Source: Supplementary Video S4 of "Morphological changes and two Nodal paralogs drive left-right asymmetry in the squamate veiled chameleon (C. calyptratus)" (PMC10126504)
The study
The authors examine how left-right patterning is established in veiled chameleon (Chamaeleo calyptratus) embryos, using gene expression, electron microscopy and live imaging.

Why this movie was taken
To follow tissue shape in a living embryo cultured outside the egg. If it is S4, it runs from stage 11 to 1-2 somites (stages approximate). No genetic treatment is stated. Nuclei are stained with the vital dye 5-SiR-Hoechst (white). Top: ventral projection, anterior up, the embryo's left on the viewer's right. Bottom: transverse optical section (about 40 µm in the paper's figure) taken at the yellow rectangle. Dorsal-ventral direction is not labelled in the section, and the purple tint in the last frame is not explained. Confocal stacks (10 µm spacing) every 20 min at 30°C; printed clock 0 to 66 h; scale bar 150 µm. Brightness and drift were corrected.

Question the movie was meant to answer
How does the embryo's shape change over time, in ventral view and in cross section, and how do its two sides compare?

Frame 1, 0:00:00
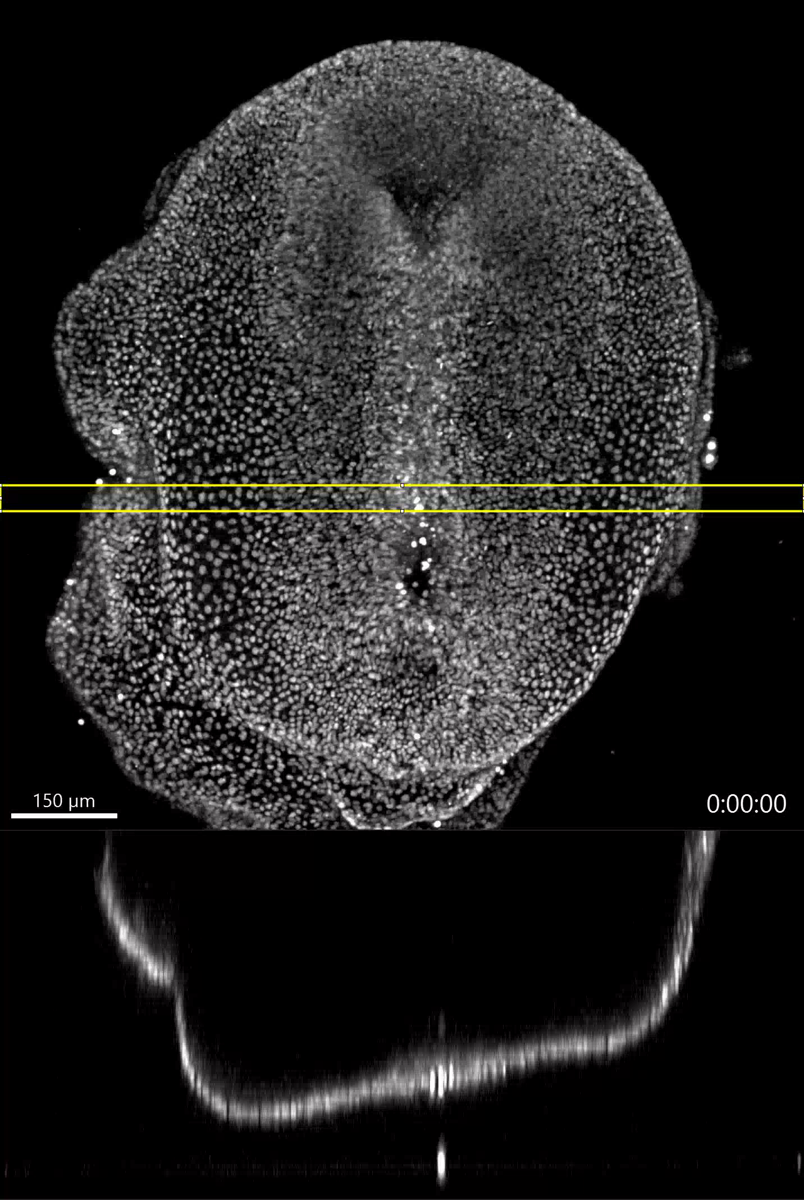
This is a veiled chameleon embryo late in gastrulation or early in neurulation, around stage 11 if the match is right. Reptile embryos pass cells inward through a posterior blastopore rather than a primitive streak (PMC2442194), and these cells lay down notochord, mesoderm and endoderm beneath the ectoderm that forms the neural plate. In mouse, motile cilia at the node help set left from right; reptiles studied so far manage without ciliary flow, and their organizer probably lies at the blastopore (PMC7043131), so differences in tissue shape or cell movement are plausible alternatives. The DNA dye reports where nuclei are, not which tissue or side they belong to.

The body axis is established, but the neural plate is unfolded and no somites are visible. Crowded nuclei form a midline band, probably axial tissue, ending anteriorly in a V-shaped depression in the presumptive head region. The posterior midline gap is probably the blastopore's ventral opening, and the compact, intense nuclei around it may be dying or shed cells. Larger, spaced nuclei at the flanks suggest flatter epithelium. Just ahead of the gap, the section shows a continuous floor, thicker medially, with steep margins. In this species the amnion closes over the epiblast before laying (PMC13392392), so these margins probably rise dorsally toward an amniotic roof beyond the imaged depth. The embryo's right lies lower than its left, but this tilt could come from mounting, so it is a baseline, not evidence of patterned asymmetry.

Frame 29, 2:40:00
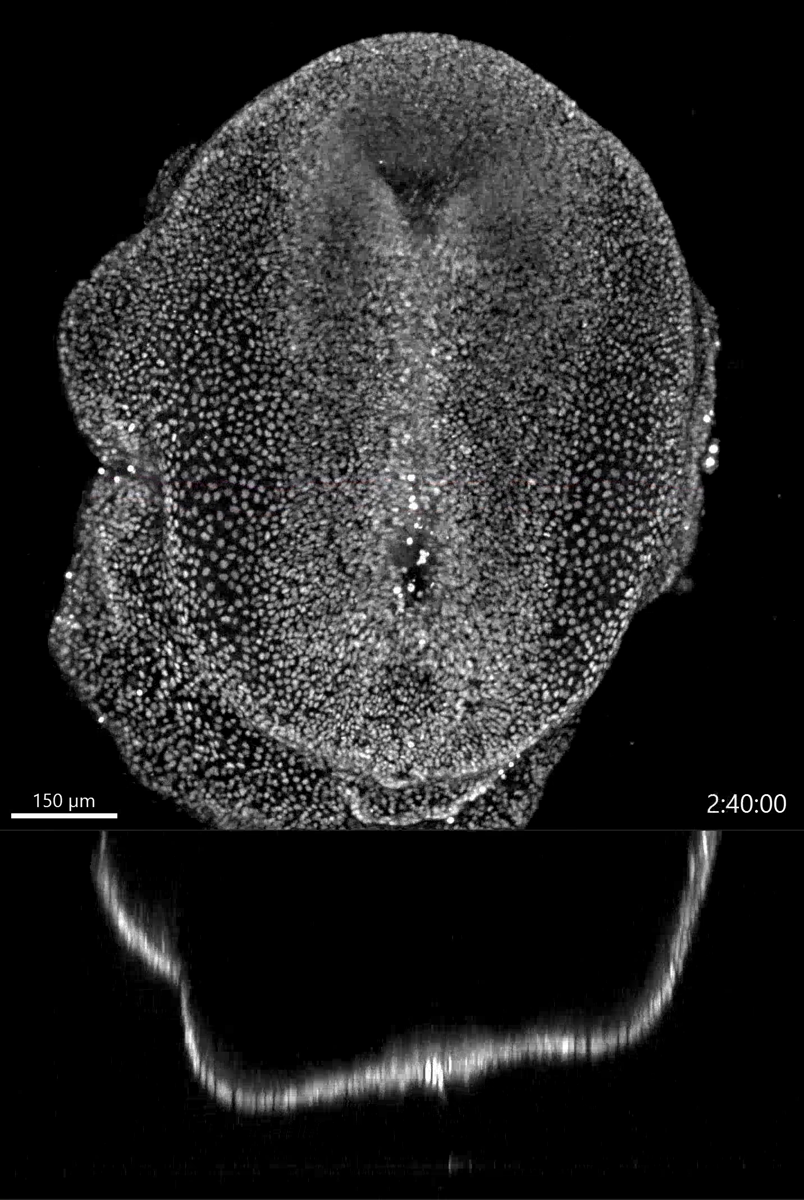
The embryo's outline changes little over these 160 minutes, with no somites and no folding of the midline in section, but its cells are already converging on the axis and lengthening it. Relative to midline nuclei, right-flank nuclei move medially by about 12 to 14 µm and left-flank nuclei by 12 to 21 µm. Over the same time anterior axial nuclei move about 17 µm toward the head and nuclei behind the blastopore about 12 µm backward. Narrowing together with lengthening fits convergent extension, although a flat projection cannot separate it fully from a change in curvature. A strip of larger, spaced nuclei now stands out along the left flank as well as the right, bordering the densely packed medial tissue.

In section, the right side has risen slightly while the left has barely moved, so the baseline tilt has eased a little. That favours gradual settling or relaxation of the sheet in culture over a growing left-right difference. The probable blastopore opening persists, still with compact, intense nuclei around it, so cell death or shedding there remains plausible but unproven.

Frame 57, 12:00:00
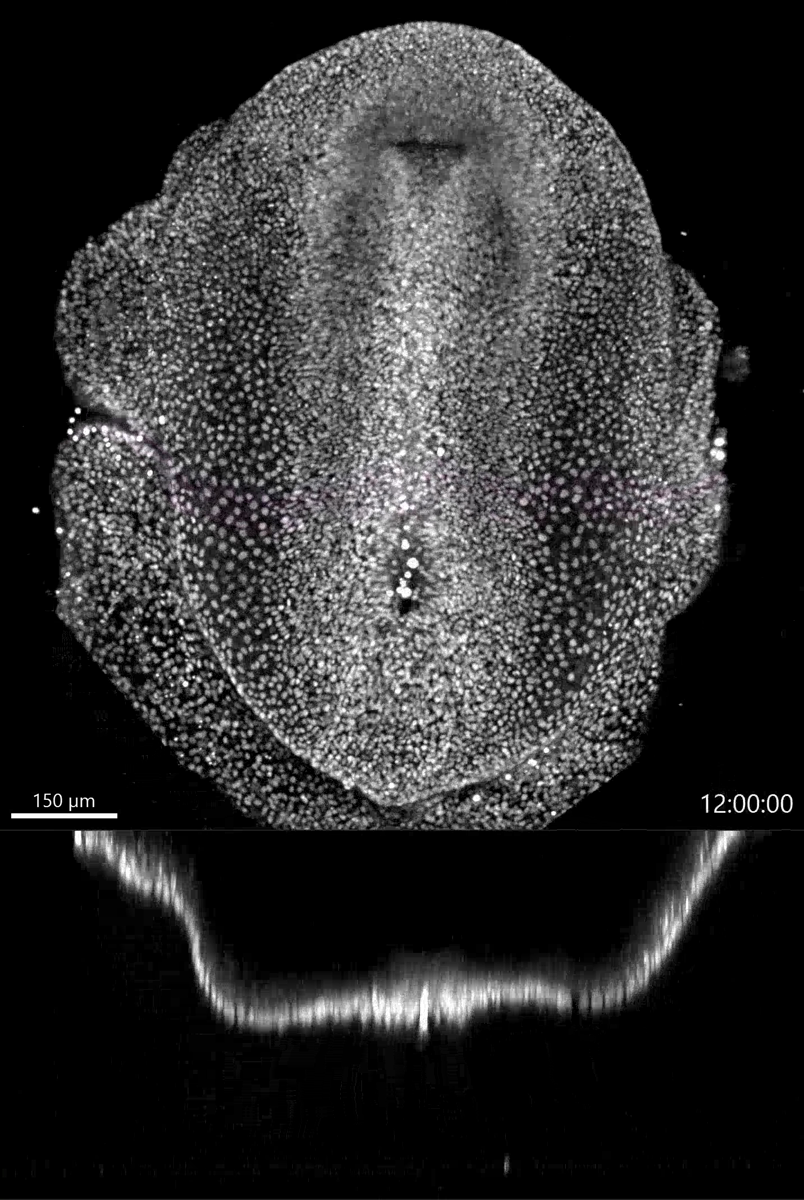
The embryo is now reshaping, becoming longer and narrower while its head end starts to fold. The head depression has gone from an open V to a sharp transverse slit with a small triangle behind it, a gradual change that is plain by 9 h. This is probably the early head fold, which in other amniotes begins the foregut pocket, although deepening of a neural groove cannot be excluded without tissue markers.

Convergence and extension are at their clearest here. Anterior axial nuclei move about 45 µm toward the head and nuclei behind the blastopore about 60 µm backward, while both flanks close on the midline, leaving dense medial tissue between broader flanks of large, spaced nuclei. The left flank moves in by about 30 to 45 µm and the right by about 16 to 20 µm. The inequality could be real, or could come from the tilted embryo levelling as its margins relax. Mesoderm accumulation may add to the thicker midline. The surrounding, probably extraembryonic, sheet has spread.

In section, the right floor rose most, and the left-right offset fell to about a quarter of its starting value by 8 h and then stopped shrinking. That strengthens settling as the cause of most of the tilt, with a small right-low offset remaining.

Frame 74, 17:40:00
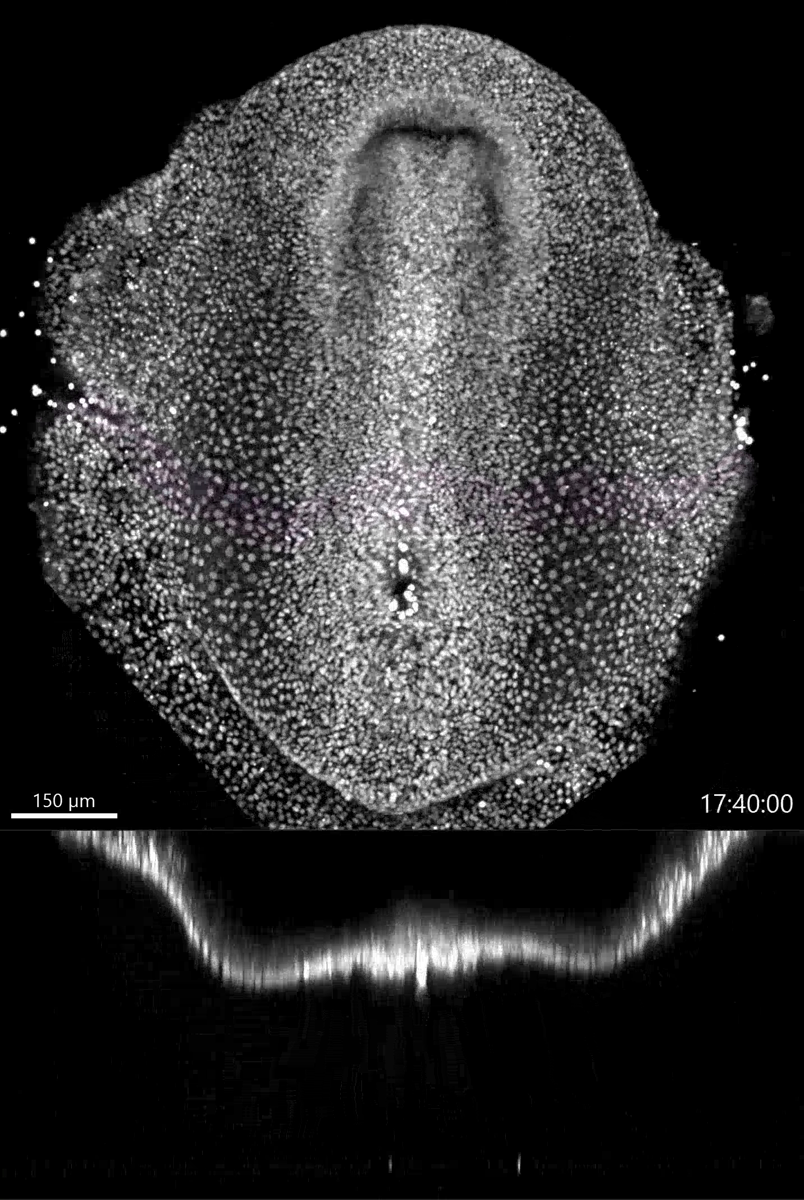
The head fold is deepening and spreading to both sides. The short transverse slit has lengthened into an arch, gradually at first, with its ends turning down toward two sharpening grooves by about 16 to 17 h, so that together they frame the head in a horseshoe. In other amniotes the anterior intestinal portal, the foregut's opening, takes this inverted-U shape, which strengthens the head-fold reading over a simple neural groove. The dense rim could include heart-forming mesoderm, but the DNA dye cannot show this. The slit still travels toward the head with the axial nuclei behind it, which advance about 30 µm as the axis goes on extending.

In section, the whole floor has risen, the midline most, leaving a shallow arch between two troughs. Axial thickening or early bending of the neural plate could cause this. The right wall slopes more gently and the outer sheet's crease has opened, so spreading and relaxation also contribute. The right trough still sits slightly lower, by the same small amount as at 12 h, so this offset looks inherited rather than growing. More bright, probably dying or shed cells have collected beyond the margins, and a clump of them shifts backward across the blastopore's opening.

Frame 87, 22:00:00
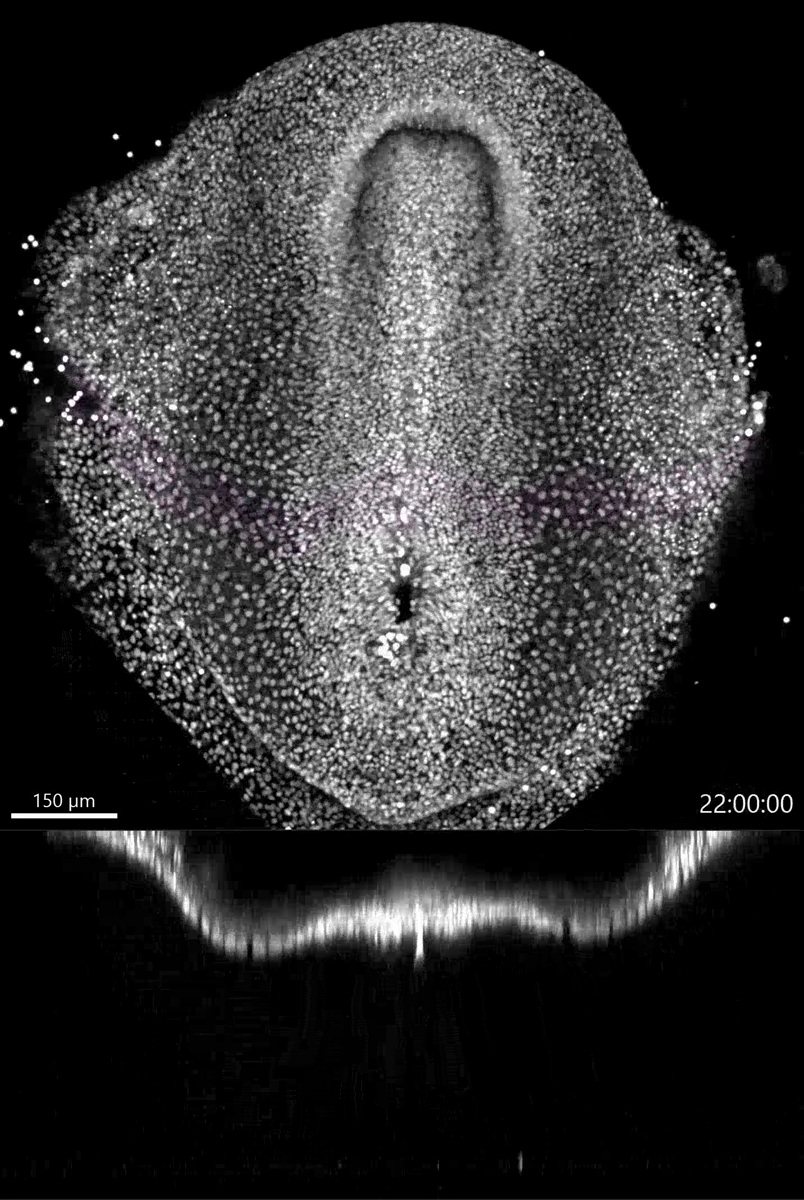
The head fold keeps sharpening: its arch is rounder, and its side grooves are now thinner, more continuous lines running back along the head. The arch now stops moving headward while axial nuclei behind it keep coming, about 20 µm in this interval, and nuclei ahead of it move back. Tissue is therefore converging on the fold from both sides, as expected if it is being tucked into a foregut pocket, though its fate is unproven.

At the back, the probable blastopore has become a clear slit along the axis, about 65 µm long by 20 h. A clump of compact, probably dying cells left its posterior half, moving fastest between 18:40 and 20 h, and ended up behind the slit, slightly to the embryo's right. Part of the apparent opening is therefore unmasking. The clump moved several times farther than the nuclei around it, so it slid over the tissue and was probably loosely attached. One clump drifting sideways is not evidence of directed flow.

In section, the midline and both troughs rose by similar amounts, so the floor lifted as a whole, either by relaxing in culture or because the embryo shifted within the imaged depth. The right trough keeps its small offset, supporting an inherited tilt over a developing asymmetry. No somites are visible yet.

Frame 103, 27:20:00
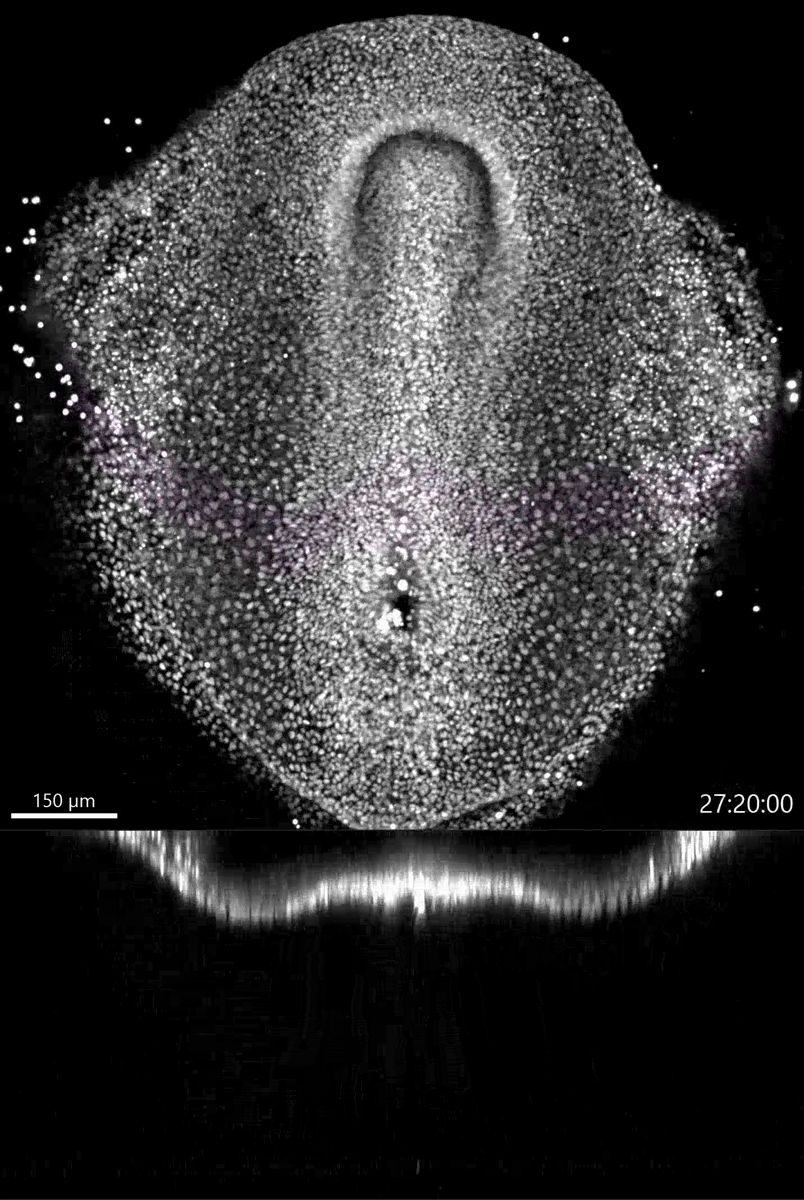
The embryo is mostly refining its existing form, with no somites yet, while tissue keeps feeding toward the head fold. Axial nuclei advance about 24 µm toward an arch that has drifted slightly back, so the fold is moving backward relative to the tissue even though it looks almost stationary. The arch becomes rounder and its rim crisper, while the side grooves barely lengthen.

At the probable blastopore, the clump of compact, probably dying cells reverses course from about 23 h. It creeps forward by about 30 µm, reaches the slit's right posterior edge by about 25 to 26 h and now partly covers it, so the slit's smaller apparent size need not mean closure. Nuclei under its starting point move the opposite way, backward by about 20 µm, so the tissue beneath does not carry it. Loosely attached debris sliding over the surface fits best, and the reversal weakens any case for steady directed flow.

In section, the floor has risen gradually and the right trough has risen more than the left, leaving them almost level. This favours an inherited tilt that is relaxing over a developing left-right difference. The surrounding sheet disappears along the posterior flanks, most clearly on the right. Nearby flank nuclei do not move inward, so it is probably rising out of the imaged depth rather than contracting.

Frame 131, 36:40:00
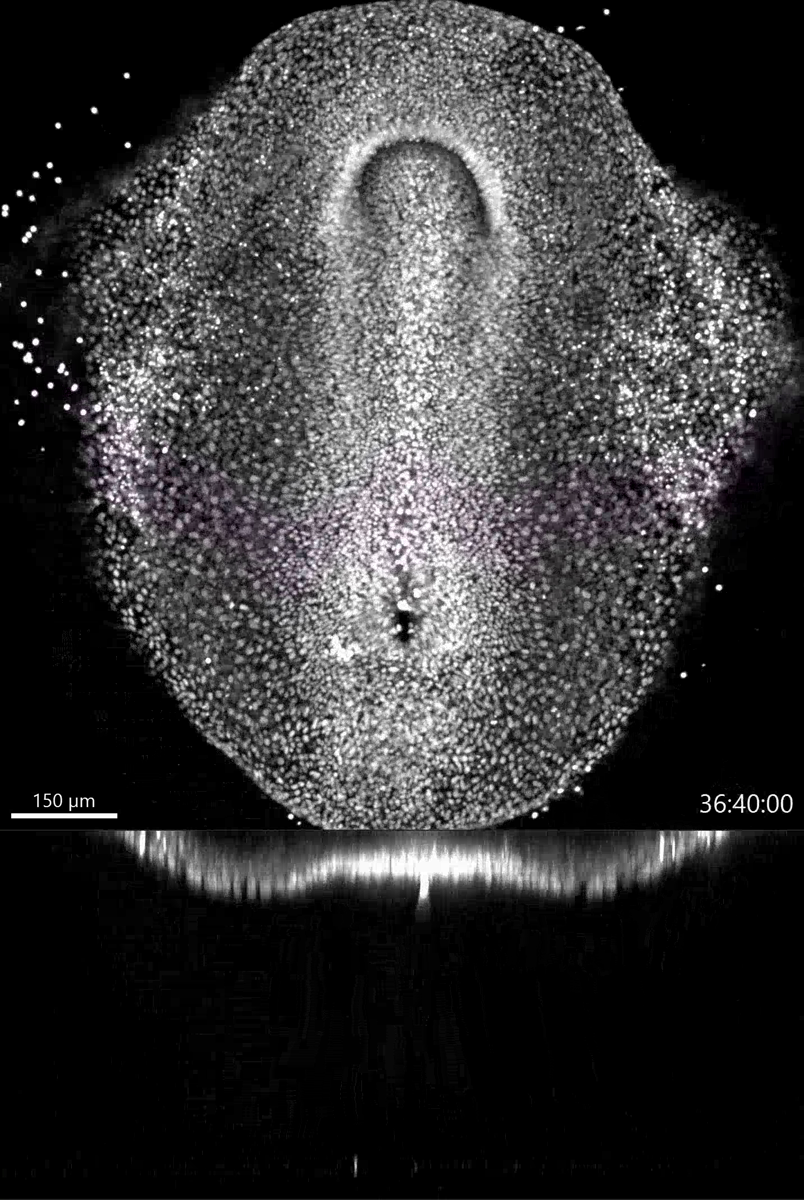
The embryo is slowly consolidating its shape, still without clear somites. The head fold's side grooves shorten and fade, leaving a compact, rounded crescent with a dense rim. The crescent stays about the same distance from the probable blastopore, but axial nuclei behind it advance another 30 µm or so, and some that lay well behind the arch now reach its rim. The probable foregut entrance is thus advancing over the tissue, the relative movement that would deepen a pocket, although nuclei passing beneath the rim are lost from view.

From about 30 h, the bright clump leaves the slit again, loosens and drifts backward and to the embryo's right, exposing an open slit ringed by radially arranged nuclei. From about 33 h the slit begins to shorten, its front edge moving back while its rear edge holds. The clump travels about 75 µm while nuclei beside it move backward by less than 20 µm, so it slides over the surface; its path does not demonstrate ciliary flow.

In section, midline and troughs rise together and become level, supporting overall lifting or a shift of the whole embryo in depth. A narrow midline projection lengthens early and persists; it could be a deep axial structure or bright cells blurred in depth. The right flank's apparent retreat is probably tissue leaving the imaged depth rather than contracting.

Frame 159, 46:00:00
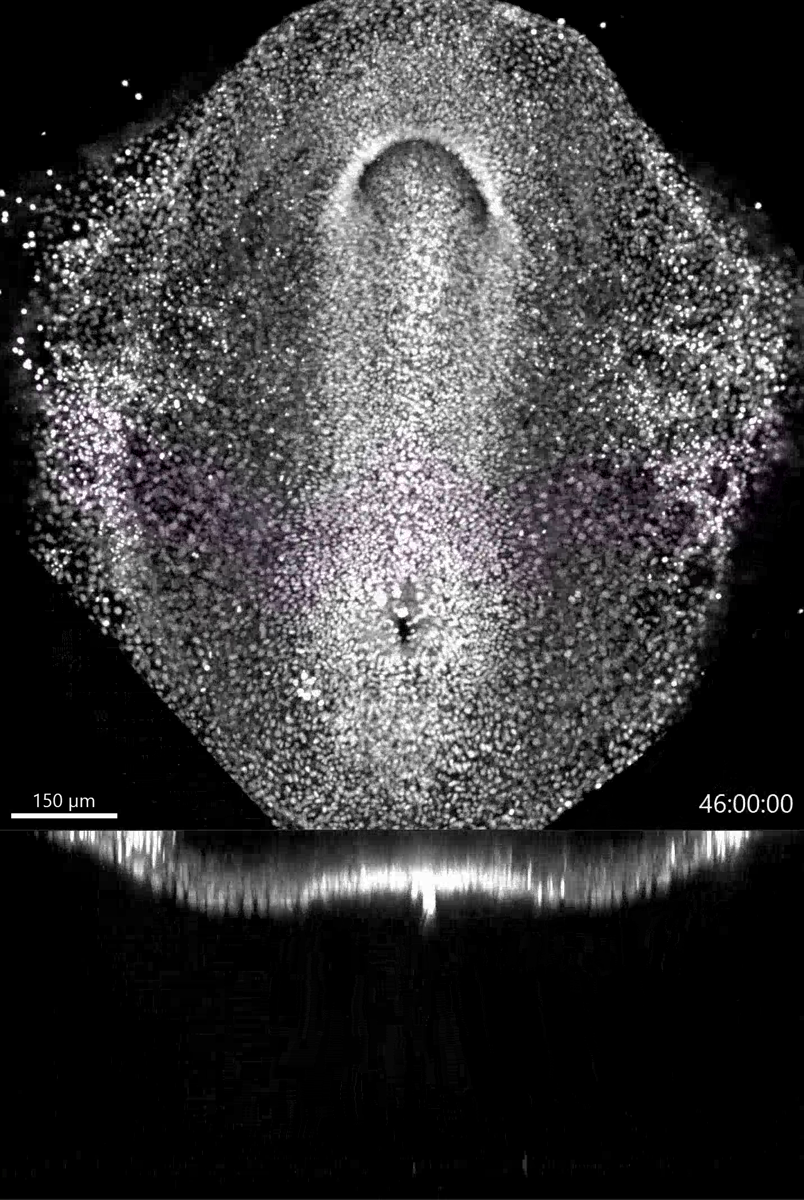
The embryo mainly holds its form, still without visible somites, but the probable blastopore is narrowing. Its slit shortens from about 54 to 40 µm and loses roughly 40 percent of its area, mostly because the front edge moves back toward a fixed rear edge. Tissue rolling or spreading over the front lip would fit, and in a turtle cells involute at the anterior and lateral rims (PMC2442194); the movie does not show inward passage. The head fold's arch stays put while its side grooves shorten a little further, and axial nuclei still advance about 25 µm toward it. The dense axial tissue has slightly more distinct side borders, possibly from mesoderm packing beside the midline.

In section, the earlier lifting reverses from about 38 h: midline and both troughs sink gradually together, keeping the shallow arch. More flank comes into view, especially on the right, which supports its earlier retreat being loss from the imaged depth. The straight posterior edges are probably limits of the recorded volume, so that flank's width says little about left-right growth.

The clump moves backward and rightward, breaks up by about 41 h, then nearly stalls. It covers about 80 µm while adjacent nuclei move less than 10 µm, so tissue movement does not carry it. Loose attachment remains plausible, and such slow, halting travel gives no support for ciliary flow.

